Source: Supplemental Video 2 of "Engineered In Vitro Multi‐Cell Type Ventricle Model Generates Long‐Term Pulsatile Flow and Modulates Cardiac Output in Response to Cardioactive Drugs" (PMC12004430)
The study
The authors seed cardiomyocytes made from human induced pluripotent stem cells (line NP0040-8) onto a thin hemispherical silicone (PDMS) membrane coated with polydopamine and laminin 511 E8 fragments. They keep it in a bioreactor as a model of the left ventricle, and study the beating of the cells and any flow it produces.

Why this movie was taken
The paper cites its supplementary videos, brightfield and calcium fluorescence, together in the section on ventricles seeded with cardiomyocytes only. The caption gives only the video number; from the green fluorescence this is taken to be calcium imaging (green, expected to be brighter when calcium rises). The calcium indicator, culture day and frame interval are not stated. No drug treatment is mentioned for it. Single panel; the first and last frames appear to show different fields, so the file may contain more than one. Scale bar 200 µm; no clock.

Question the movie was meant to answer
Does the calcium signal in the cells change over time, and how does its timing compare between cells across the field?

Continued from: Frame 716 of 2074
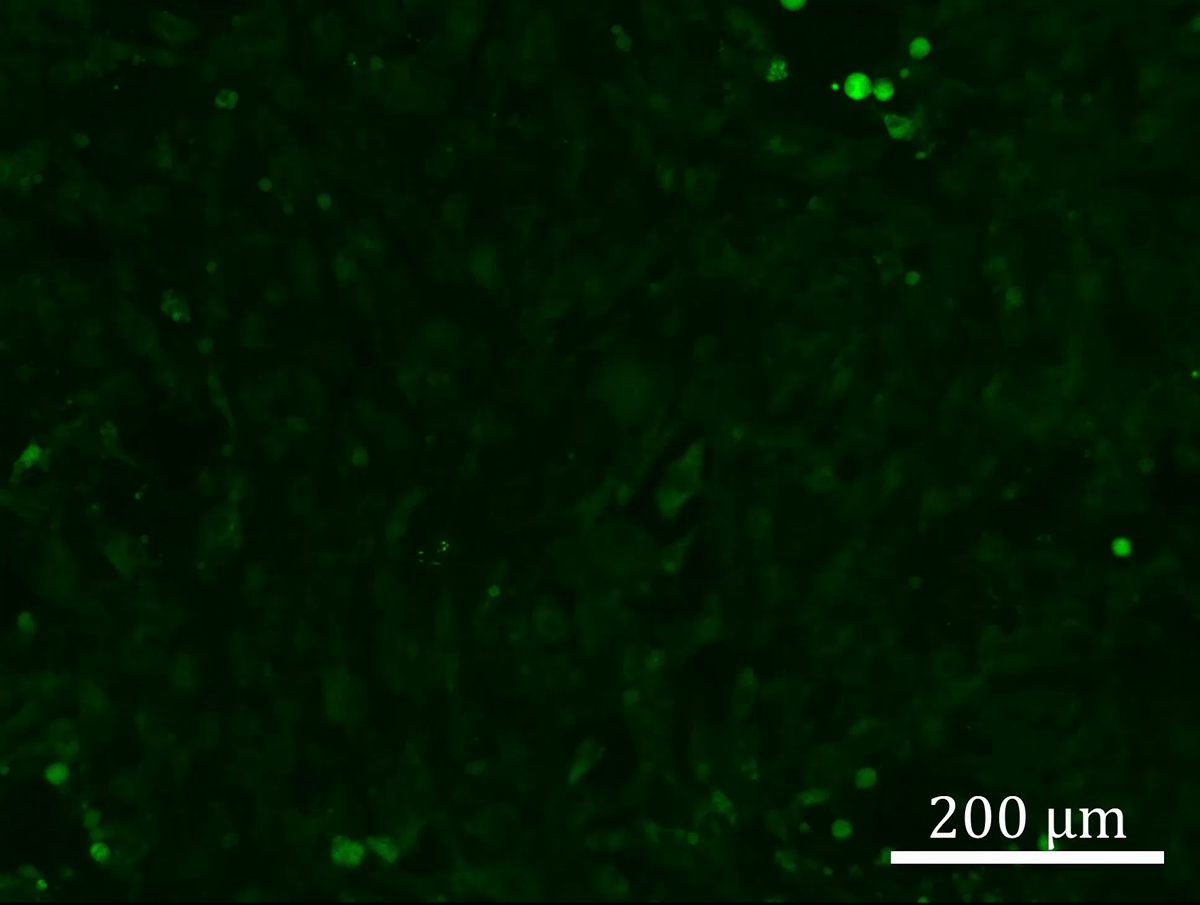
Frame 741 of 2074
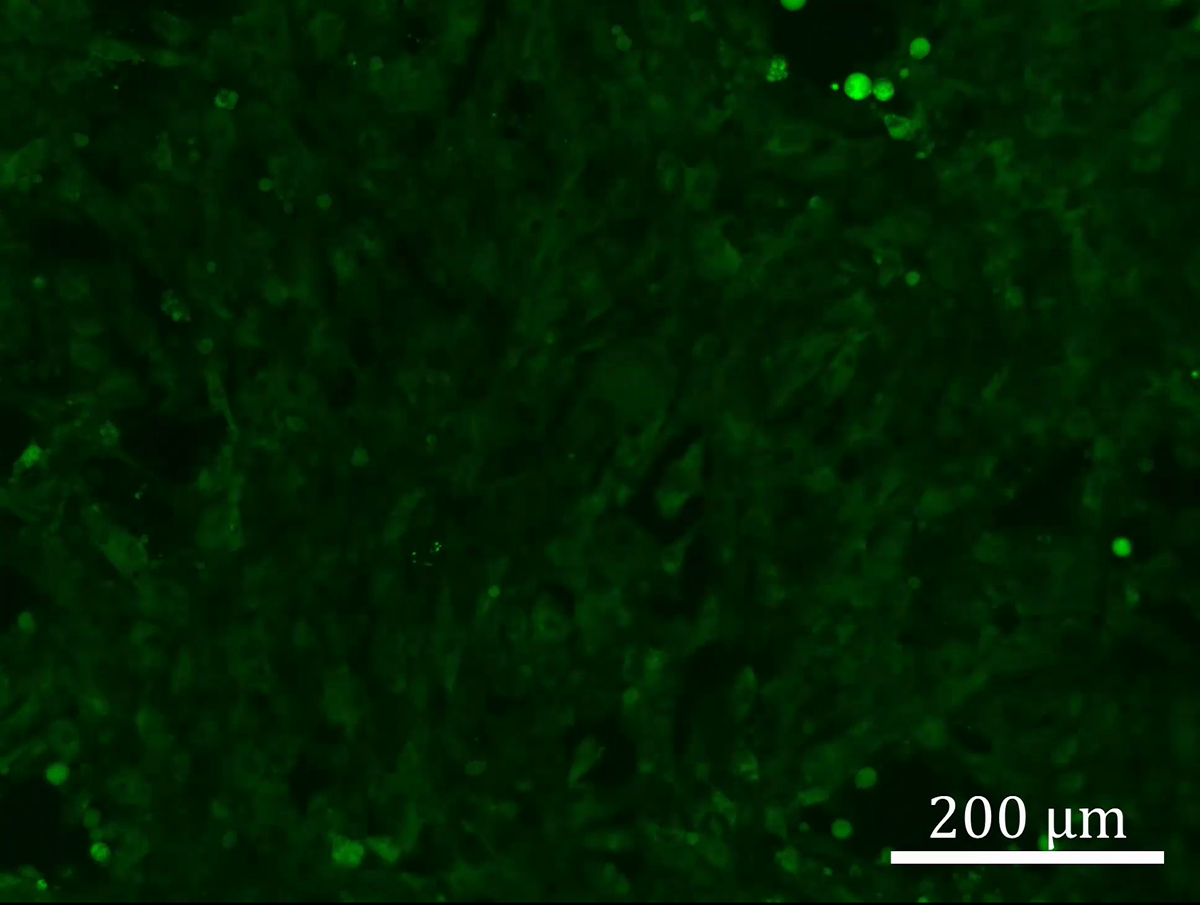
The second sheet ends a quiet diastole and fires its next beat. Cytoplasmic calcium sinks only slightly from 716 to 737, so SERCA and sodium-calcium exchange have nearly finished clearing it, then rises across the field by 741 to about 40% of the way to the height of the previous peak. The onset is thus confined to about four frames, as expected of triggered ryanodine-receptor release, though the peak still lies ahead. The rounded cells stay steady, arguing against a lamp change.

The previous upstroke was already part-way up at 596 and so began shortly before it, giving a beat interval of about 144 frames. On the shared real-time scale that is slower than the first sample's 84.

Cells on both sides of the gaps have all begun to brighten by 741, but those toward one corner of the field are slightly further up the rise than those diagonally opposite. Excitation probably arrives from that side, with a lag well under four frames. The isolated spindle cell again barely brightens, consistent with poor coupling or a non-myocyte identity. A cluster of granules moves several micrometres, but it drifted the same way during the preceding quiet phase, so it is probably loose material in the fluid and says nothing about contraction.

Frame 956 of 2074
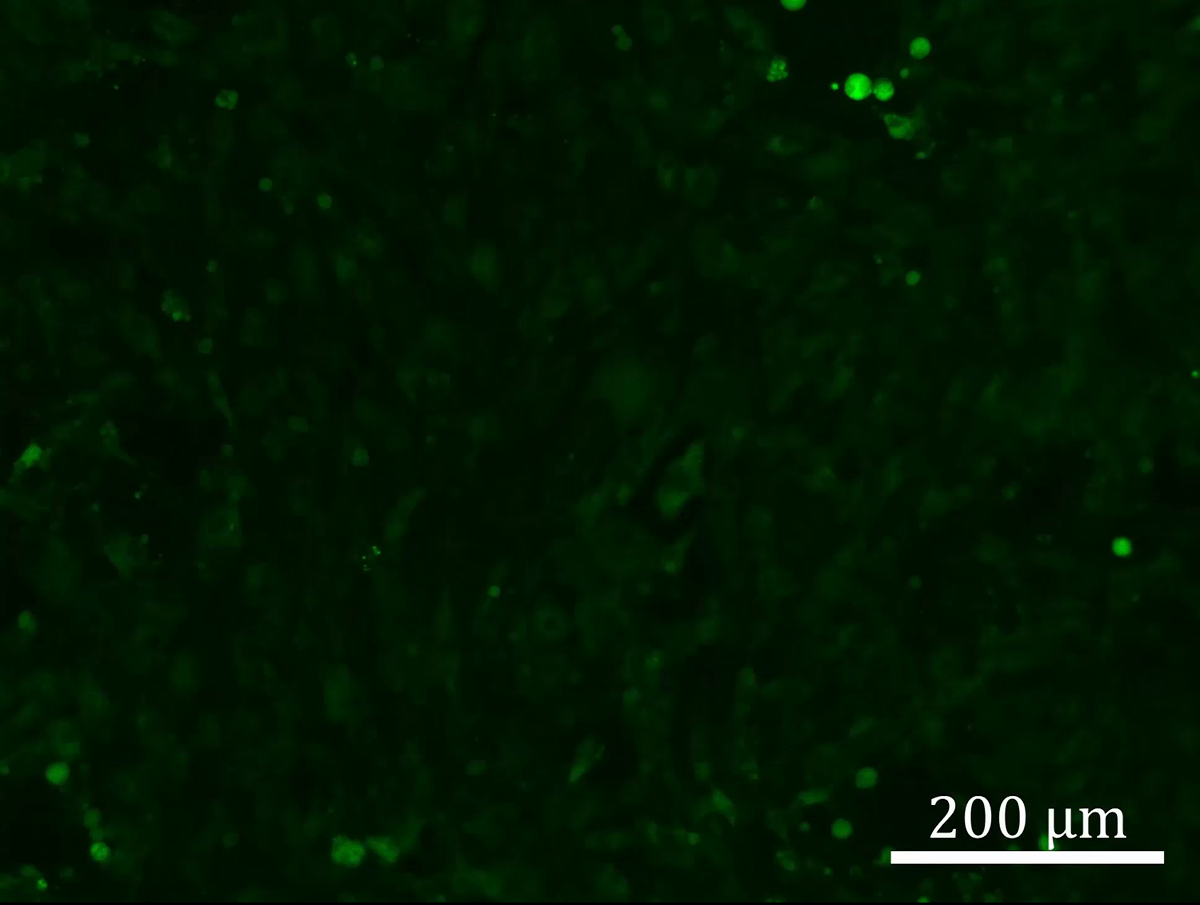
The second sheet completes the beat begun by 741 and fires another, and its rhythm is uneven. Cytoplasmic calcium peaks near 757, has mostly fallen by 829, rebounds field-wide from about 832 to a peak near 853, then sinks to rest by 956. The upstrokes lie about 95 frames apart, against about 144 before, and at least 120 frames then pass without another. An unstable or competing pacemaker could do this.

The second beat starts when calcium is some 80% cleared, before the resting level, so SERCA and sodium-calcium exchange had not finished with the first. Both beats nevertheless decay equally slowly, to half height in about 32 frames, so the shorter interval did not visibly change clearance.

The early beat's first brightening, at 833, is again strongest toward the same corner of the field as at 741. Excitation thus seems to enter from the same side in both beats, which makes a new pacemaker on the opposite side less likely. Cells around the gaps otherwise rise and fall together, while the bright rounded cells stay steady.

A granule cluster near the centre keeps drifting about 40 µm one way through both beats, as loose material carried by fluid would.

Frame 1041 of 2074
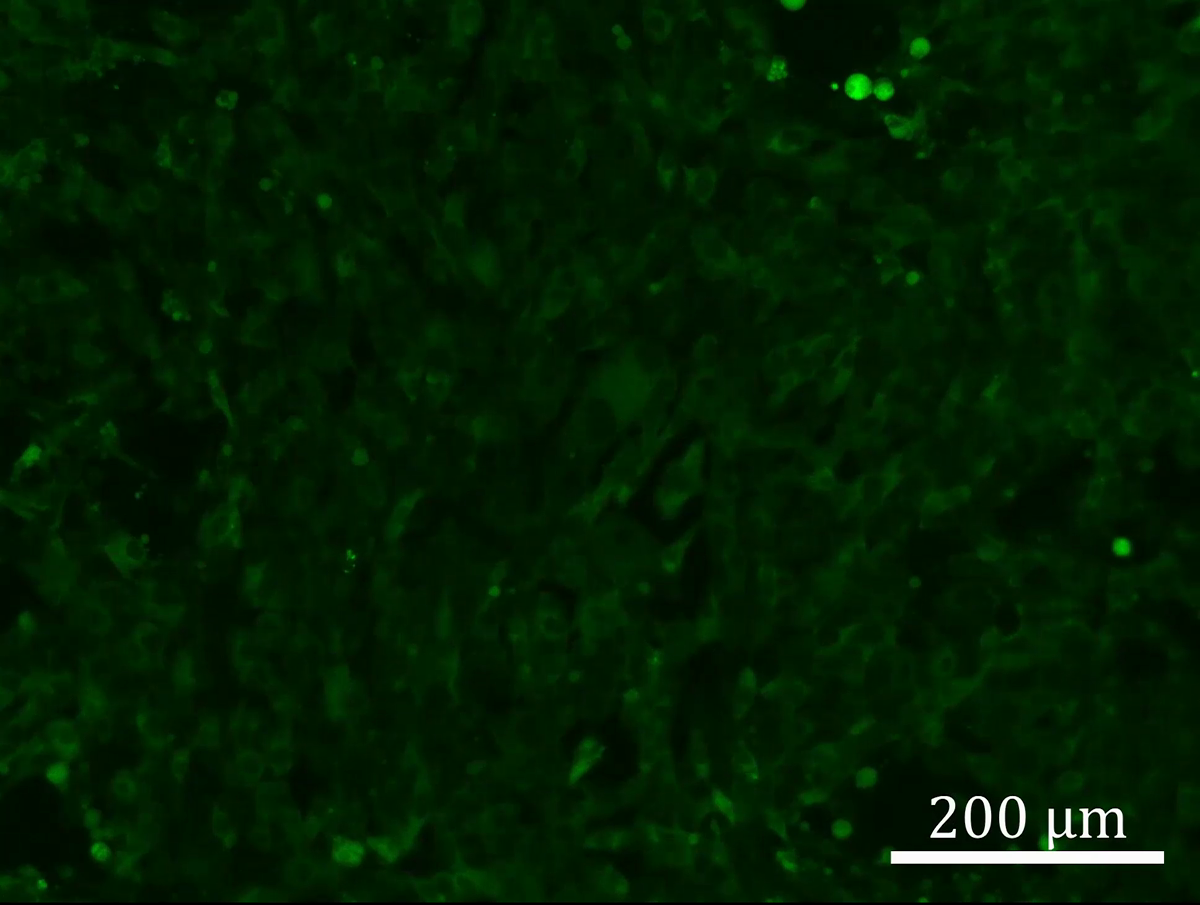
The second sheet stays quiet until about frame 966, then fires one full beat. Cytoplasmic calcium begins to rise by 969, reaches its peak near 989, then falls through 1041 without reaching the earlier low. SERCA and sodium-calcium exchange are therefore still clearing it.

The preceding upstroke began near 832, so this interval is about 135 frames. That resembles the first (about 144) and leaves the 95-frame beat as the odd one out. The early beat was followed by an interval of nearly ordinary length, without a fully compensating pause, so an early extra beat that reset the pacemaker would fit, though too few beats are seen to establish a base rhythm.

The first brightening, at 969, is again strongest toward the same corner as in the two earlier upstrokes, with the diagonally opposite cells behind by less than a frame or so. A repeatable direction fits a wave conducted from outside the field or its edge rather than cells firing independently.

The gaps keep their outlines between 985 and 1001, so contraction is not resolved. The isolated central spindle cell and the bright rounded cells change little. The granule cluster keeps drifting, supporting loose material.

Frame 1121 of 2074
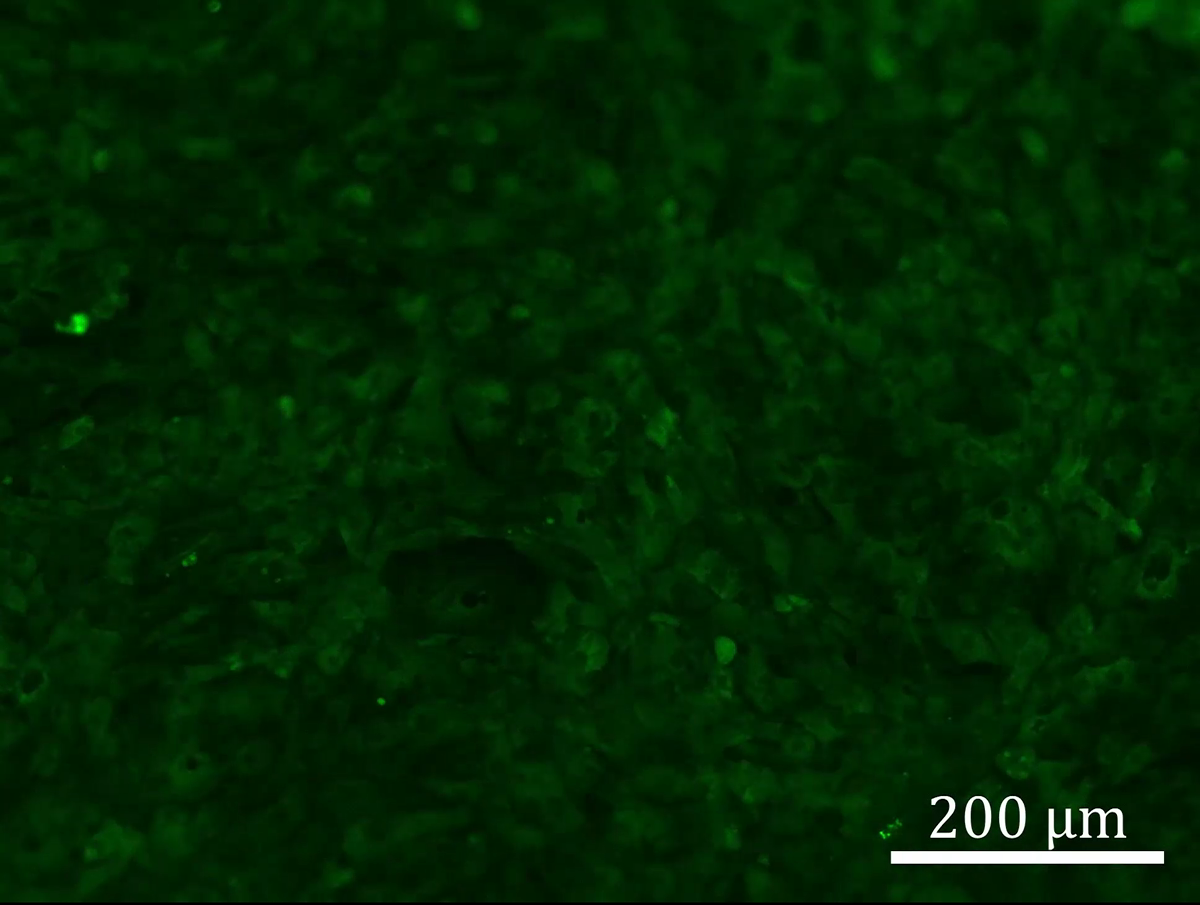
The movie moves to a third preparation, Sample 3, so its beat must be judged independently. This sheet fires too: after a quiet start, cytoplasmic calcium begins to rise across the field between frames 1113 and 1117 and is well up by 1121, as triggered ryanodine-receptor release would produce, although its peak is not yet defined. The intensely bright clump at the edge of the field stays nearly steady, arguing against a lamp change.

These cardiomyocytes form a more continuous sheet, with few open gaps and few bright rounded cells, perhaps because fewer are detaching. Several cells enclose small dark holes, possibly vacuoles. Cells all around the large dim central patch brighten in the same beat, consistent with gap-junction coupling. At 1117 the cells toward one corner of the field are further up the rise than those diagonally opposite, a lead of about one frame, so excitation probably arrives from that side. The patch itself stays much dimmer, perhaps a thin, spread cell or a non-myocyte.

Cells hardly move as calcium rises, so shortening may still lag or be weak here.

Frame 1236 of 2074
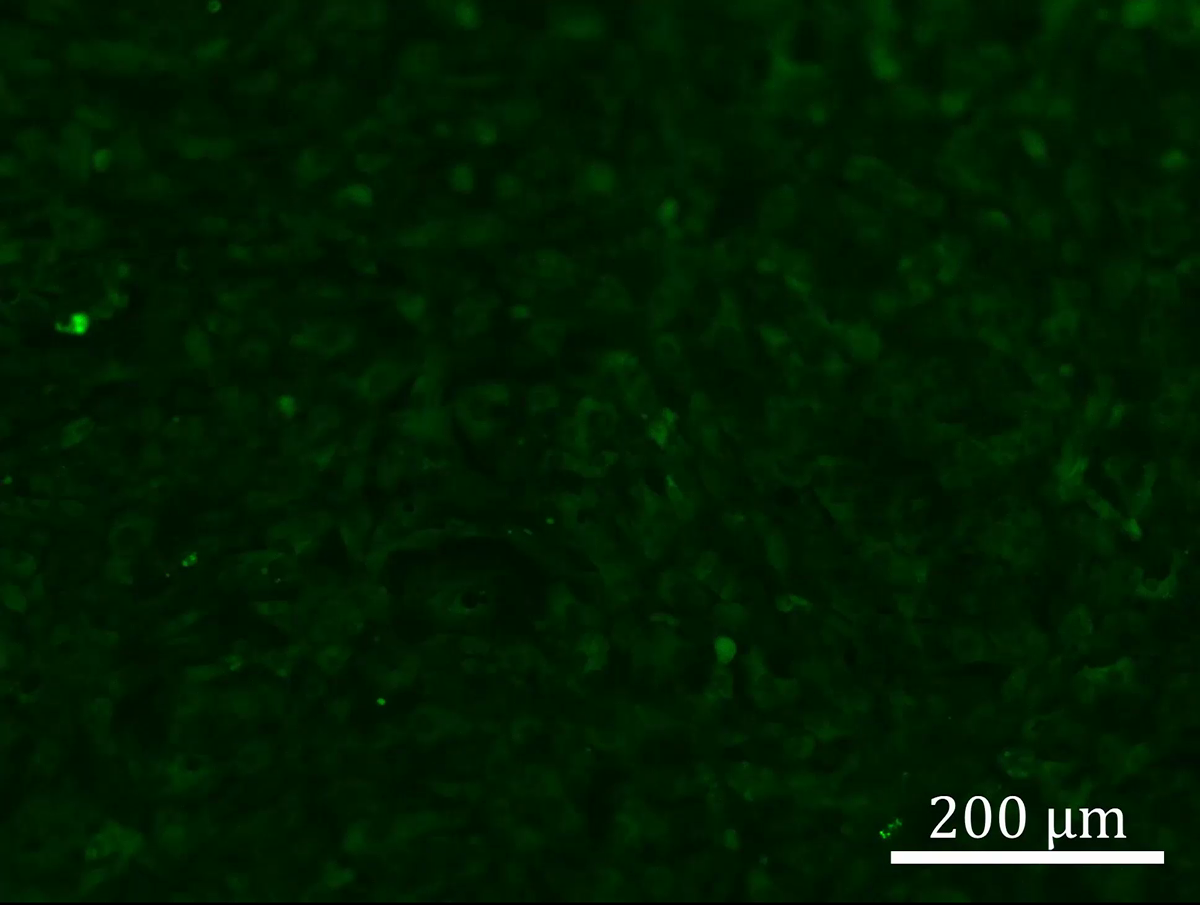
The third sheet completes its calcium rise and spends the rest of this interval clearing it. Cytoplasmic calcium is still climbing at frame 1121, peaks near 1133, then falls steadily to a low near 1233, most of it by about 1198. SERCA and sodium-calcium exchange would produce this slowing as calcium runs down. Half the rise is lost about 29 frames after the peak, against about 20 in the first sample. No new upstroke is seen for at least 115 frames, so this beat is longer than the first sample's on the shared real-time scale.

Dark openings between cells, and some I called possible vacuoles, stand out most just after the peak and fade by 1236. Bright rims around them would do this by contrast alone, so they are not evidence of shortening.

Cells all around the dim central patch share the phase, while the patch barely changes as its neighbours sink toward its level. That fits a poorly coupled cell or a non-myocyte, although weak dye loading remains possible.

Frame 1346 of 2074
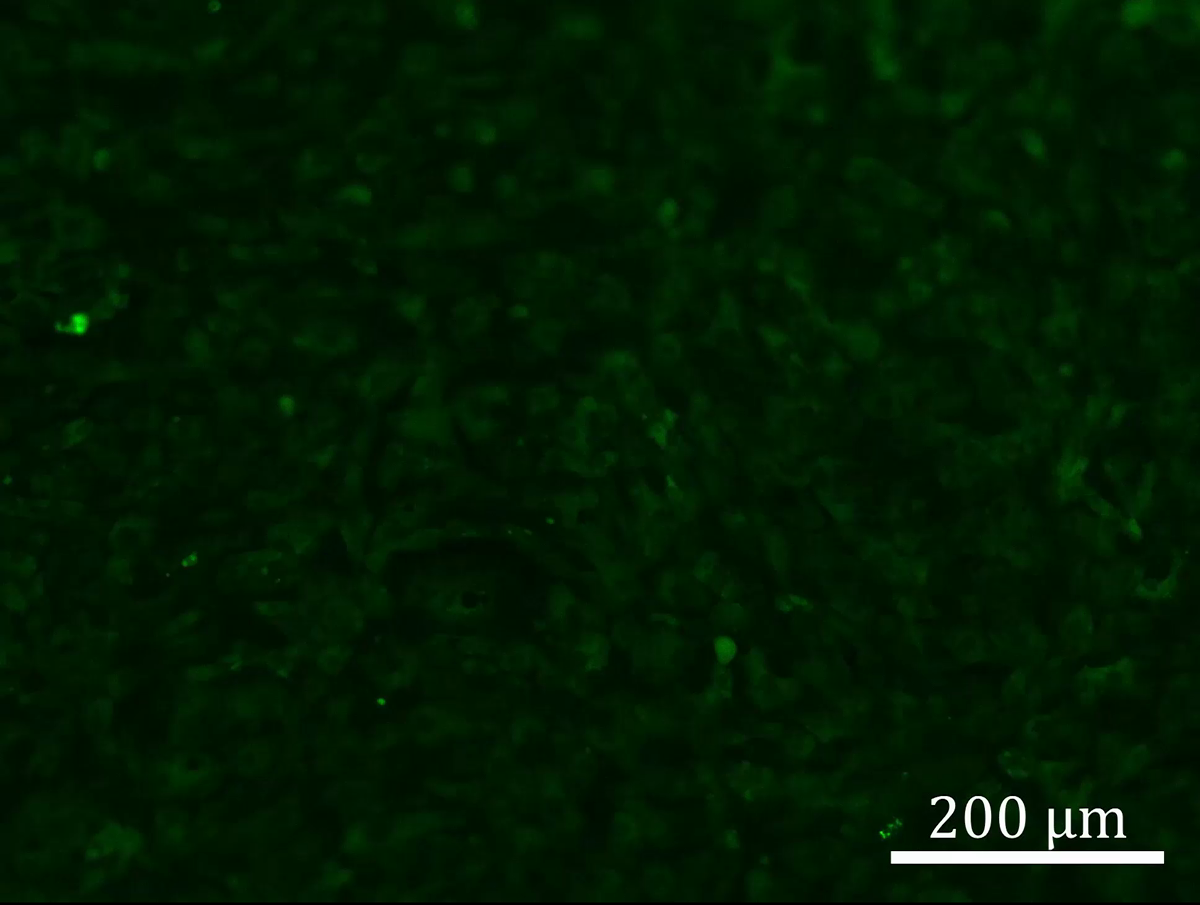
The third sheet fires a second beat and clears it again, so its transient is repeatable. Cytoplasmic calcium starts to rise by 1237 and peaks near 1253, consistent with triggered ryanodine-receptor release. It then falls steadily, returning by 1346 to about the earlier low. The fall to half height takes about 29 frames, as after the first peak, suggesting that SERCA and sodium-calcium exchange clear both beats alike.

The previous upstroke began near 1115, so the beat interval is about 120 frames, slower than the first sample's 84.

The first brightening is again unevenly spread: at 1237 cells toward one corner have covered about a fifth of their rise, those diagonally opposite about a tenth. This is the same corner as in the last beat, so a wave of about one frame's delay probably enters from that side. Cells all around the dim central patch otherwise share the phase while the patch barely changes, consistent with poor coupling or a non-myocyte.

Granules beside the patch hold position through the beat, so shortening is too small to resolve.

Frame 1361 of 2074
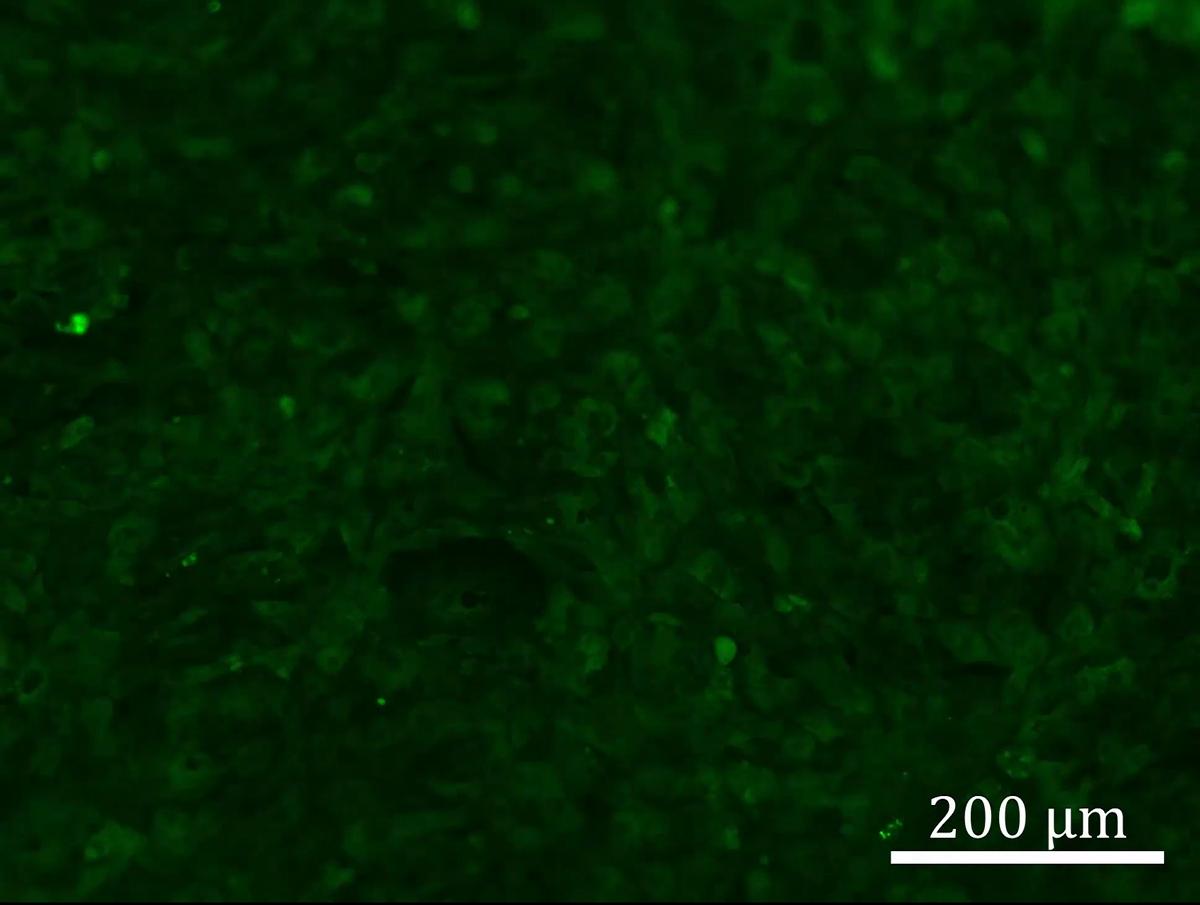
The third sheet ends a quiet diastole and fires its third beat, and this time the start of the wave is caught. Cytoplasmic calcium stays almost flat from 1346 to 1356, so removal by SERCA and sodium-calcium exchange has nearly balanced any leak or entry. At 1357 cells in one corner of the field have begun to brighten while most others are still at rest; by 1361 all have risen, to about half the height of the previous beat's peak. This steep start is consistent with triggered ryanodine-receptor release.

The leading corner is the same as in the two earlier beats, so excitation probably enters there each time and spreads from cell to cell, presumably through gap junctions. The far side follows by about one frame over roughly 650 µm, an estimate finer than the sampling. Control iPSC-derived sheets paced at 0.5 to 1 Hz conducted at about 9 to 11 cm/s (PMC7844414), which would cover that distance in about 7 ms, so this sheet may conduct more slowly, or its leading cells may simply rise faster.

The previous upstroke began near 1236, so this interval is about 121 frames, much like the 120 before. The patch and bright rounded cells change little. Granules barely move, so any contraction is still small or has not developed.

